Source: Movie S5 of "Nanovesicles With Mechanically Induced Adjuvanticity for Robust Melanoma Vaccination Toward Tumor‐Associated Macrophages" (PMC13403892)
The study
The authors make polymer nanovesicles decorated with helical polymer chains of different lengths, intended to vary vesicle stiffness, and test how macrophages respond to them, including through the mechanosensitive ion channel Piezo1.

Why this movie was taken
It is one of a series comparing treatments (PBS, undecorated vesicles, three chain lengths, and a Piezo1 agonist). Here, M2-like RAW264.7 mouse macrophages (induced with IL-4) receive P-P30, the vesicle with the middle chain length, in calcium-containing medium. Green is Fluo-4, a dye that brightens when intracellular calcium rises. Left panel: without GsMTx4. Right panel: cells pre-treated with GsMTx4 (3 µM, 30 min), used to inhibit Piezo1. Live confocal imaging at 37°C, one image every 15 s for 10 min; clock printed at lower left of each panel. Scale bars 10 µm. The graph over each panel plots fluorescence change (F-F0) against time; the whole curve is already drawn in the first frame and is the same in the last.

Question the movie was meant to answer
Does Fluo-4 fluorescence change in macrophages over 10 min with P-P30, and does it differ with GsMTx4 pre-treatment?

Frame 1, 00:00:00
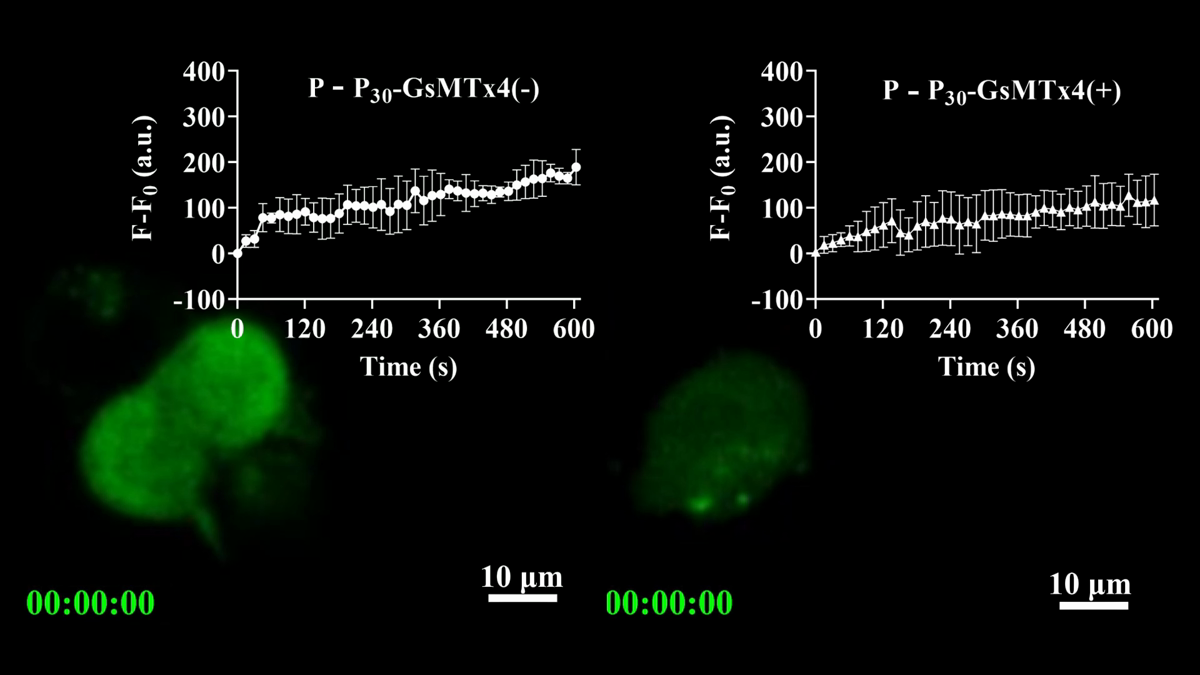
These M2-like macrophages normally hold cytosolic calcium near 100 nM, against roughly millimolar calcium outside, by pumping it out across the plasma membrane and into the endoplasmic reticulum. Piezo1, a trimeric cation channel, opens when membrane tension rises, so a vesicle that presses on or bends the membrane during contact or uptake could let calcium in, and Fluo-4 would brighten. GsMTx4, a spider-venom peptide, acts through the lipid around the channel and blocks other cationic mechanosensitive channels too (PMC7725602), so a smaller rise would suggest Piezo1 without proving it. Store release and store-operated entry could also contribute.

At time zero the cells are at their starting calcium level. Without GsMTx4, two rounded macrophages press together, either neighbours or perhaps recent daughters, and one extends a thin process; both already show diffuse Fluo-4 signal through the cell body. A faint patch lies beside the process. The single GsMTx4-treated cell is about 40% as bright. It holds two bright puncta near one edge and fainter ones further in, probably dye trapped in organelles, beside a dimmer oval about 6 µm across that is probably its nucleus. Fluo-4 is not ratiometric, so the difference may reflect dye loading or focus as much as resting calcium. It also matters later: F-F0 is not divided by F0, so a more heavily loaded cell gives a larger rise for the same calcium change.

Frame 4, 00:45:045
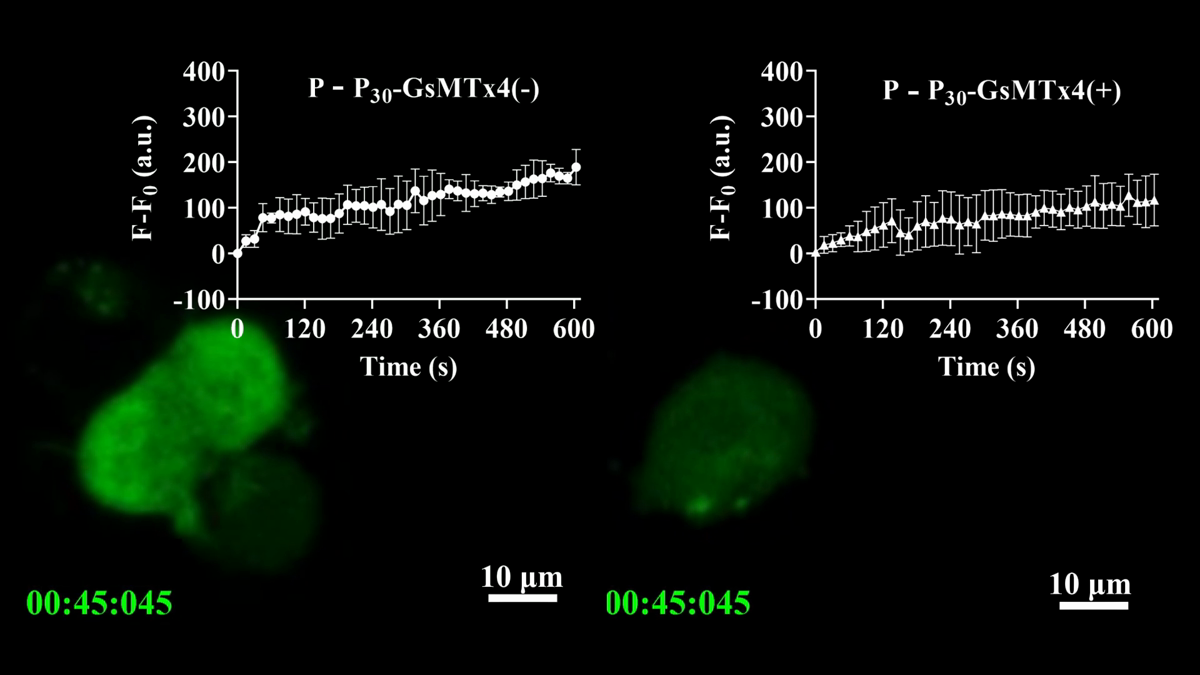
Cytosolic calcium probably begins to climb in the untreated pair: Fluo-4 changes little for the first 30 s, then steps up by about 13% by 45 s, most clearly in the outer cytoplasm of the cell bearing the process. The plotted mean creeps up from the start and makes its largest step at 45 s. Single Piezo1 openings usually inactivate within tens of milliseconds, so a rise this slow would more likely reflect many vesicle contacts opening channels repeatedly, perhaps amplified by store release.

The process shortens and thickens into a stub, as actin-driven protrusions do when they retract. Beside it, the faint patch fills out by 15 s into a round, dim body about 17 µm across. It is probably a weakly loaded neighbour entering the focal plane, though a large bleb is possible. The pair does not brighten until half a minute later, when this body hardly changes, so that focal change does not by itself explain the step.

The GsMTx4-treated cell also brightens gently: its diffuse signal is about 10% up by 45 s, mostly within the first 30 s, like its group's early slow climb. Its smaller puncta fade, perhaps by leaving focus, and stand out less as the cytosol around them brightens.

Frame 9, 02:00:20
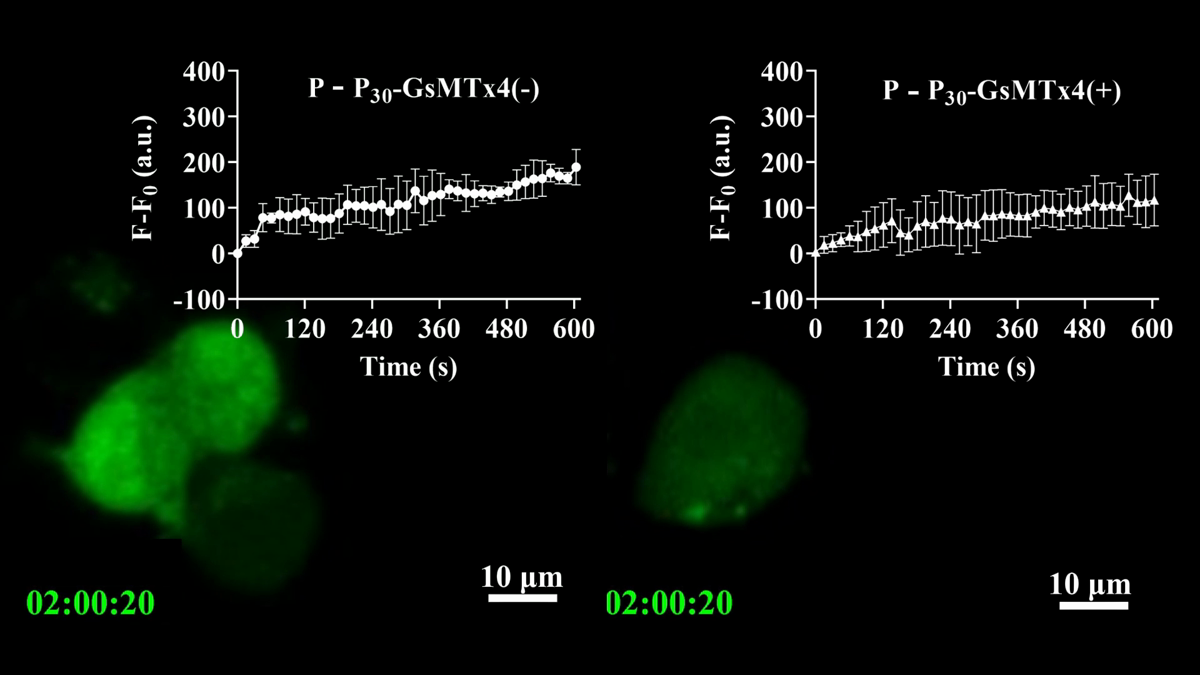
The untreated pair probably keeps its calcium raised, but the two cells differ. In the cell with the stub, Fluo-4 goes on brightening in the half away from its partner until about 1:45, while the partner stays level; there are no spikes or travelling waves, and the plotted mean flattens near 80-90. A steady level would mean that entry or store release roughly balances pumping by PMCA and SERCA, although brief spikes could fall between 15 s samples. I called the bright half outer cytoplasm, but it could include the nucleus, where Fluo-4 can look brighter because it binds calcium more tightly there (reported in heart cells, PMC6373492).

That cell's thin outer process thickens into a tapered protrusion, so its edge is still remodelling, probably through actin. The dim round body keeps its size for over a minute, favouring a weakly loaded neighbour over a bleb.

The GsMTx4-treated cell smooths its outline and continues a slow, diffuse rise, reaching about 20% above its start by 2:00 while its group's mean climbs to about 60. So calcium probably rises under the inhibitor too, though a small change in focus or thickness could add to it. Its two edge puncta persist, consistent with compartmentalised dye.

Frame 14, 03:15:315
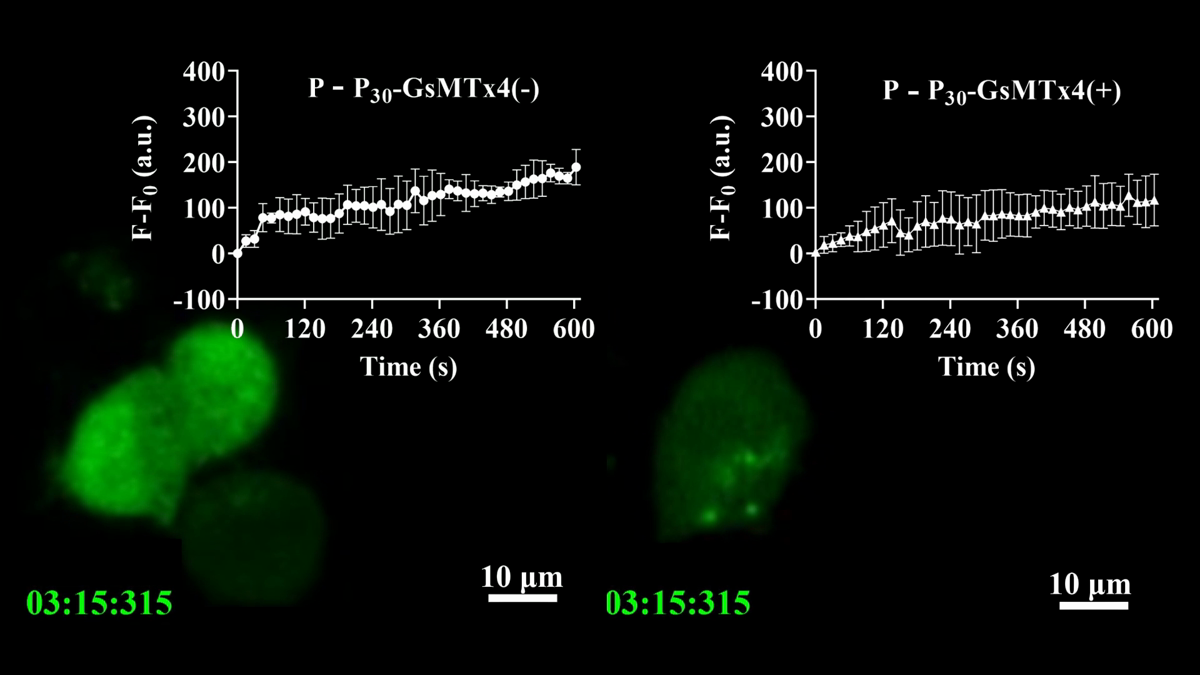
The untreated pair probably still holds its raised calcium: Fluo-4 dips by about 8% around 2:15 to 2:30 and recovers by 3:00, with little net rise, while its group's mean edges up to about 105. In the lower cell the bright half keeps the same fairly sharp border throughout. Diffusion should flatten a cytosolic calcium gradient within seconds, so this border favours the nucleus, or uneven dye or thickness, over local entry. The probable nucleus of the GsMTx4-treated cell is dimmer than its cytoplasm, however, so the nuclear reading is unsure. The lower cell's tapered protrusion shrinks back to a stub, and the cleft between the partners sharpens.

In the GsMTx4-treated cell the diffuse signal slips slightly from its 2:00 level, while from about 2:30 the faint puncta inward of the two at its edge brighten and spread, beside the dim oval. They last tens of seconds, too long for typical calcium puffs, so they are probably dye-containing organelles moving, filling or coming into focus as the cell changes shape. Vesicle uptake could add to them, but nothing here labels P-P30. They already hold the whole-cell signal level while the diffuse part falls, so they can support F-F0 without any cytosolic calcium rise.

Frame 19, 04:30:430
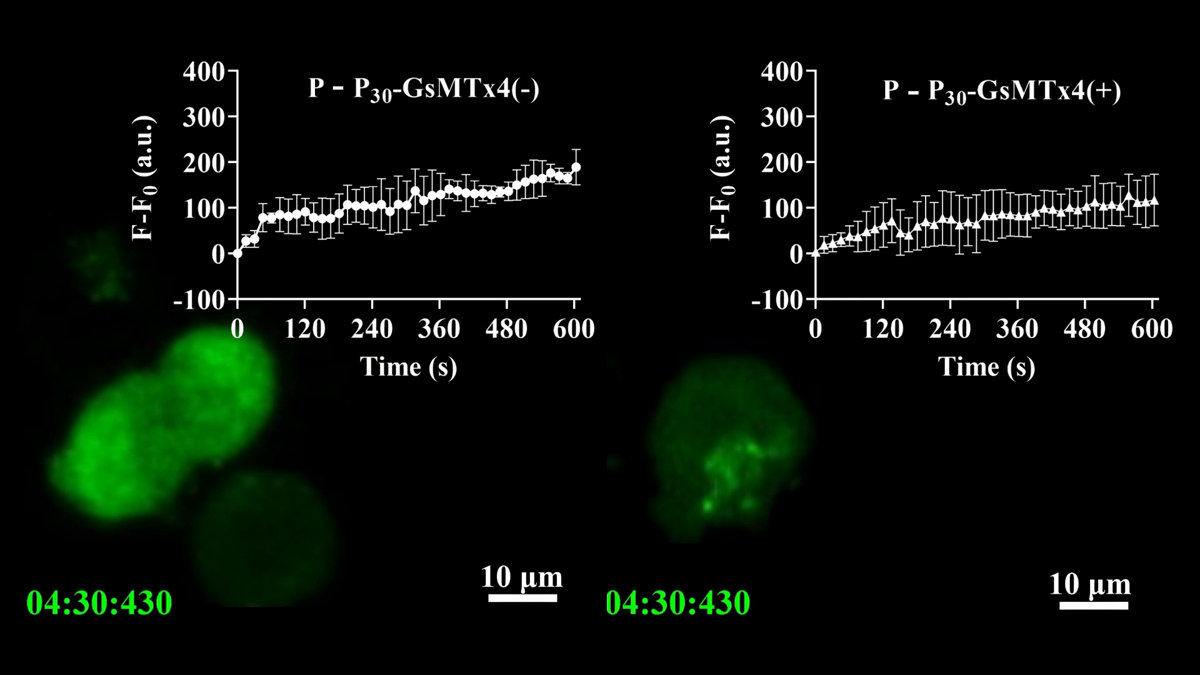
The untreated pair probably still holds its raised calcium: Fluo-4 wavers by about 5% with no spikes or waves, and the plotted mean stays near 100. The partners' shared border becomes harder to see as the cleft shallows, probably because they press closer or tilt in the focal plane; fusion can't be inferred. In both, signal is strongest at the end facing away from the partner, consistent with nuclei at opposite poles, as in recent daughters, though uneven thickness could do this. The lower cell retracts its stub beside the dim neighbour, and by 4:00 pushes out a small, faint lobe at its outer end, either a bleb or a ruffle. A small bright nub appears on the upper partner's edge facing the neighbour.

The GsMTx4-treated cell rounds its upper end and narrows below. Its diffuse signal falls back almost to its starting level, while its puncta multiply into curved strands, so its whole-cell signal holds only because of the strands. I favoured endosomes or lysosomes, but these shapes also fit dye-loaded mitochondria or another network beside the nucleus. Mitochondria taking up cytosolic calcium would fit cytosol dimming as organelles brighten, but so would a shift of the focal plane.

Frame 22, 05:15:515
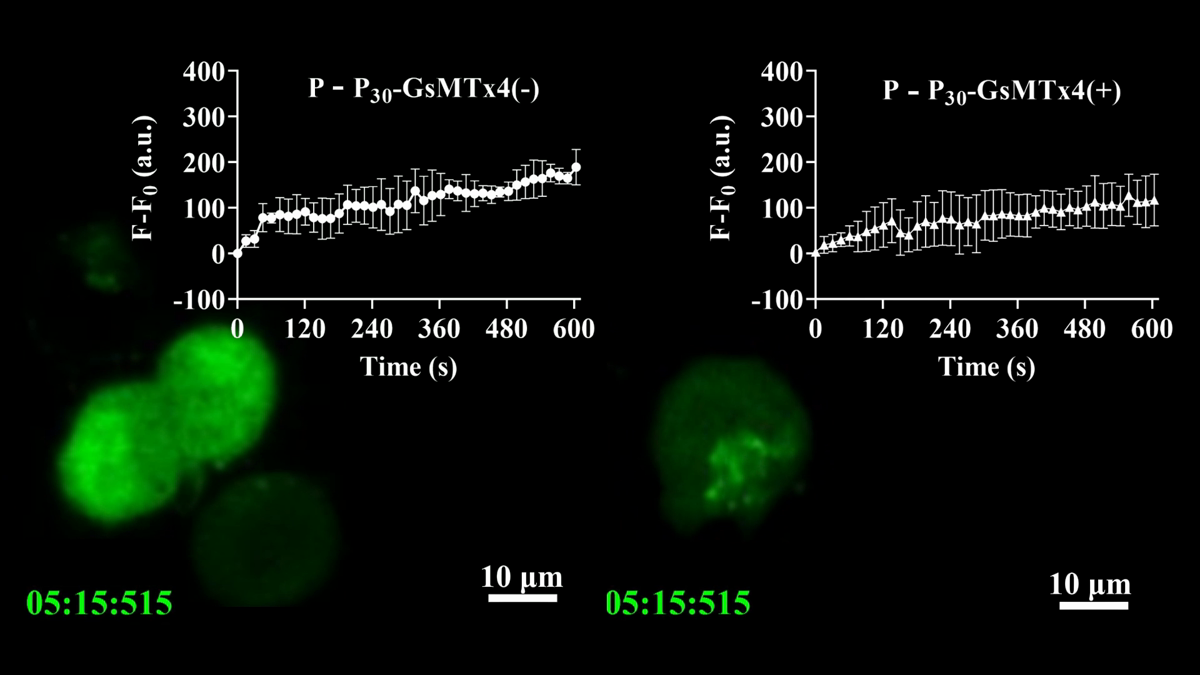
Calcium in the untreated pair probably takes a second, smaller step up. Fluo-4 brightens at 4:45, slips at 5:00 and is about 14% above its 4:30 level at 5:15, by similar amounts in both cells, while the dim neighbour changes much less. The plotted mean also jumps to about 135 at 5:15. Renewed entry or store release could do this; samples 15 s apart also jitter by about 5%, so a small focus change may contribute. The lower cell draws in its faint outer lobe by 5:00 and rounds up, while a faint, thin protrusion spreads from the upper partner, beside the cleft and its bright nub, toward the dim neighbour. Calcium can regulate actomyosin, but macrophages remodel their edges anyway. The cleft deepens again, so the earlier blurring was probably tilt or contact, not fusion.

The GsMTx4-treated cell keeps its strands in one cluster while its diffuse signal recovers slightly. This persistence favours a real organelle network, mitochondrial or endolysosomal, over brief focus flicker. A faint, mostly unlabelled cell or fragment above the untreated pair also holds puncta, so punctate dye isn't specific to GsMTx4.

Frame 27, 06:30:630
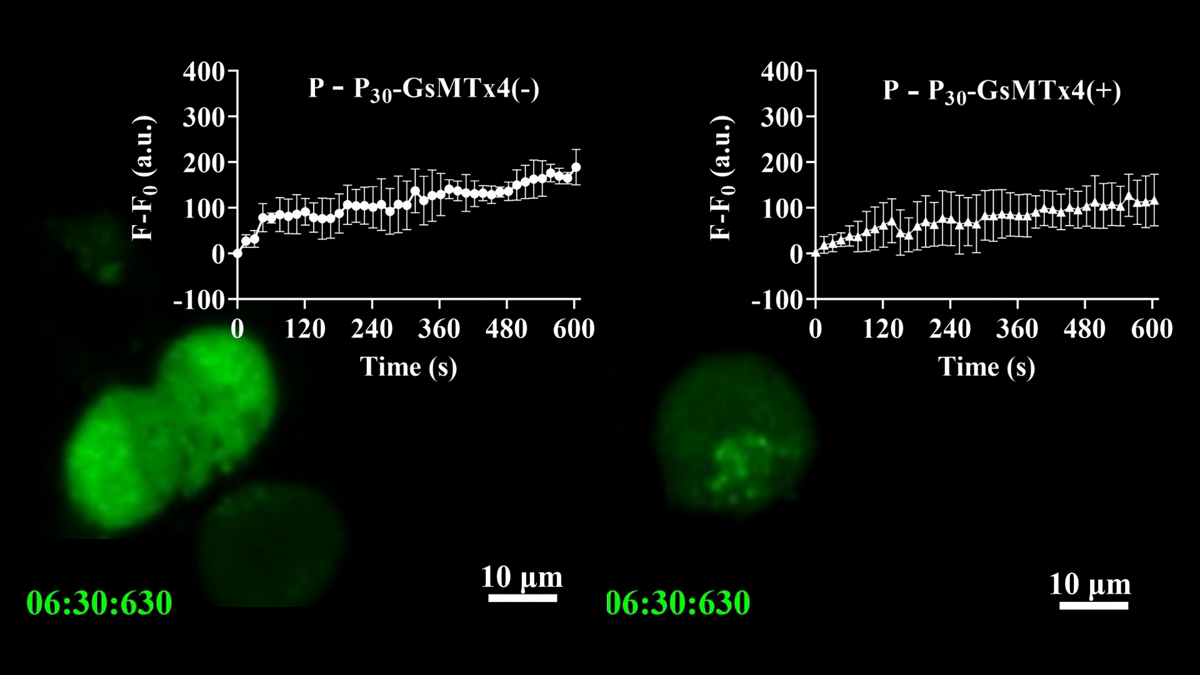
The untreated pair probably still holds its raised calcium: Fluo-4 stays near the level reached at 5:15, about 4% below that peak by 6:30 and with no further rise in either cell, and the plotted mean settles near 130-140. Small dark spots become clearer by 6:15 to 6:30 in the dimmer region near the partners' junction. They are probably vacuoles or other organelles that exclude dye, and they suggest this region is organelle-rich cytoplasm, which would leave the brighter, smoother outer parts to the nuclei, though thickness could also explain the difference. The upper partner's thin protrusion beside the dim neighbour becomes a ragged fringe, probably actin ruffles. Macrophages often take up fluid through such ruffles, so some spots could be macropinosomes, but no engulfment is visible and P-P30 is unlabelled. The dim neighbour draws back slightly and its near edge flattens.

The GsMTx4-treated cell retracts its two lower projections by about 6:15 and rounds up, with little diffuse change, so its edge still remodels under the inhibitor. Its cluster shrinks a little and shows some separate puncta at its lower edge, through reorganisation or a focus shift, while its group's mean creeps towards 90.

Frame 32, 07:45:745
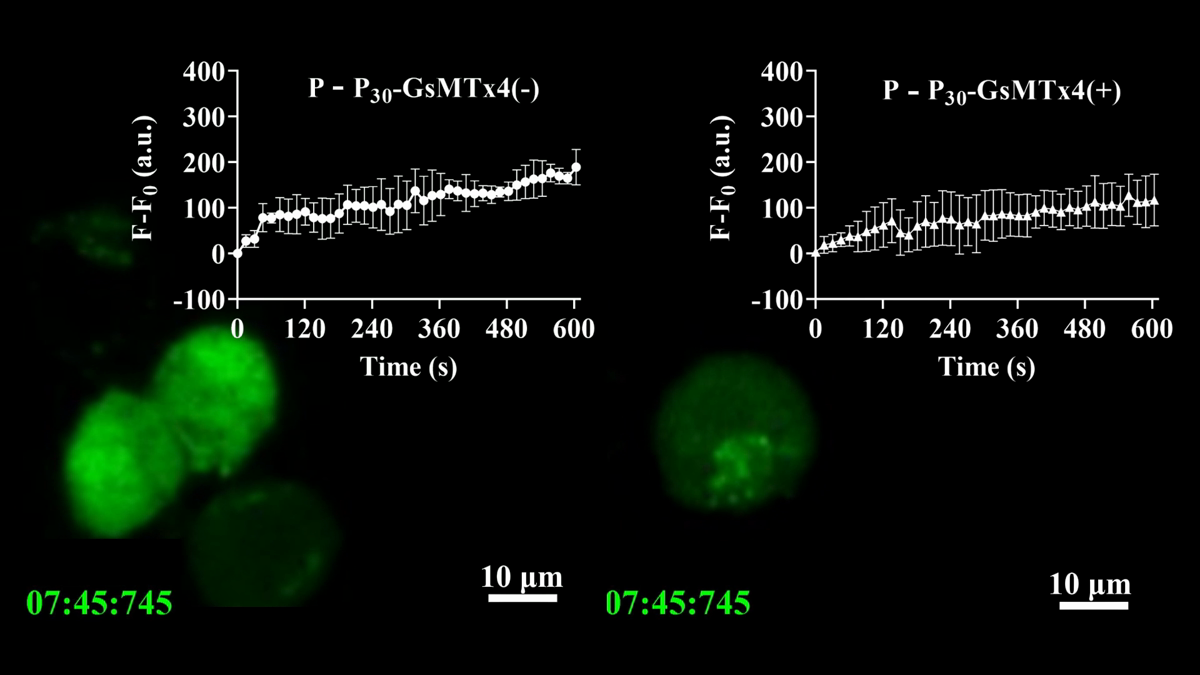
The untreated pair probably still holds its raised calcium: Fluo-4 shows no spike, wave or net rise in either cell, and the plotted mean stays near 130-135. Entry or release still seems balanced by pumping, and nothing suggests runaway calcium from a torn membrane. The partners' border sharpens into a thin line with a deeper notch by 7:30, which fits two closely apposed cells rather than fused ones. The upper partner's ragged fringe is drawn into its smooth edge, probably a retracting ruffle, while the bright-tipped nub next to it stays out toward the dim neighbour.

The dim neighbour's rim streaks and puncta become clearer, including a new bright spot on its far side by 7:45, perhaps membrane folds or peripheral organelles holding dye. Its interior stays dim and steady although it shares the same medium, so it may be poorly loaded, or may simply respond less.

The GsMTx4-treated cell stays round. Its diffuse signal begins to creep up, about 4% over this interval, and its puncta draw into a slightly tighter cluster, consistent with organelles repositioning, while its group's mean reaches about 90-100.

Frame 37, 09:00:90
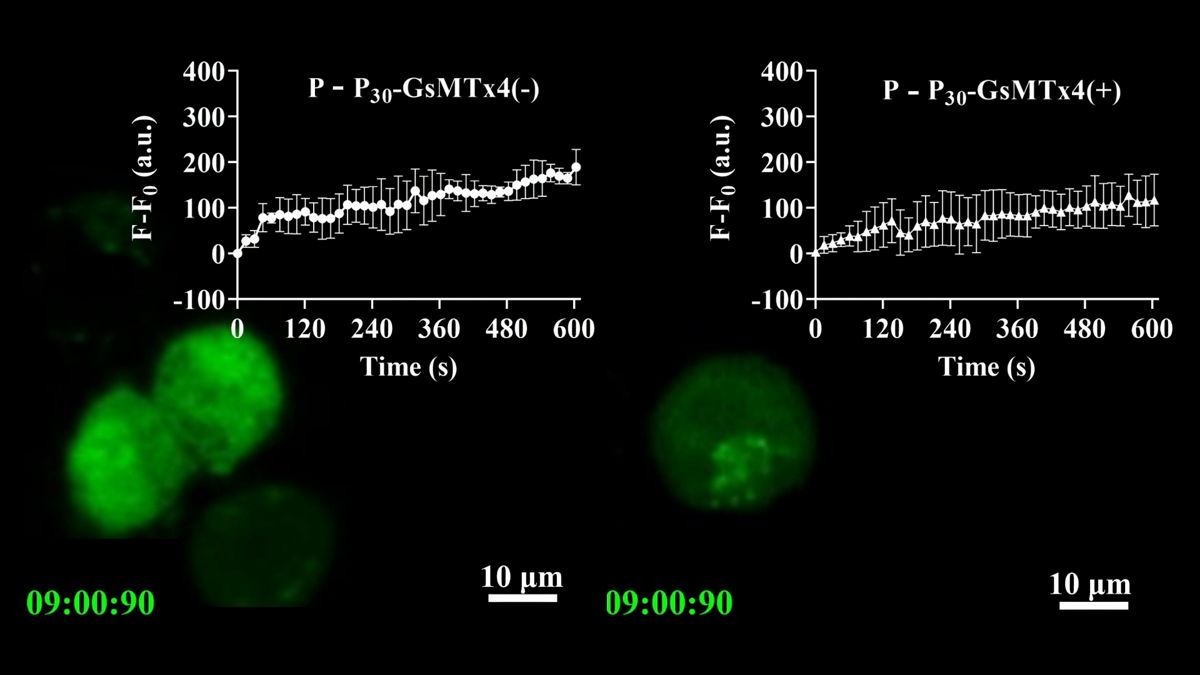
The untreated pair probably still holds its raised calcium, since Fluo-4 shows no spike, wave or net rise in either cell. Its group's mean climbs from about 135 at 8:00 to about 165 at 9:00, so other measured cells may be gaining calcium as entry slightly outpaces pumping. The displayed signal has room to brighten, so this pair does not appear to share that climb.

In the upper partner, dark oval gaps near the junction become clearest at 8:45 and partly blur by 9:00. They are probably vacuoles or macropinosomes shifting through focus, but their contents are unknown. That cell's bright-tipped nub facing the dim neighbour broadens and shortens but is still visible at 9:00, so it is only partly retracted. The dim neighbour's rim streaks fade, favouring transient folds or focus over stable organelles.

The GsMTx4-treated cell stays round, with its punctate cluster in place, while its diffuse signal rises slowly and evenly to about 24% above its start. Its group's mean hovers just above 100. The rise spreads beyond the puncta, so cytosolic calcium probably climbs under the inhibitor, although a rounder, thicker cell could also look brighter.

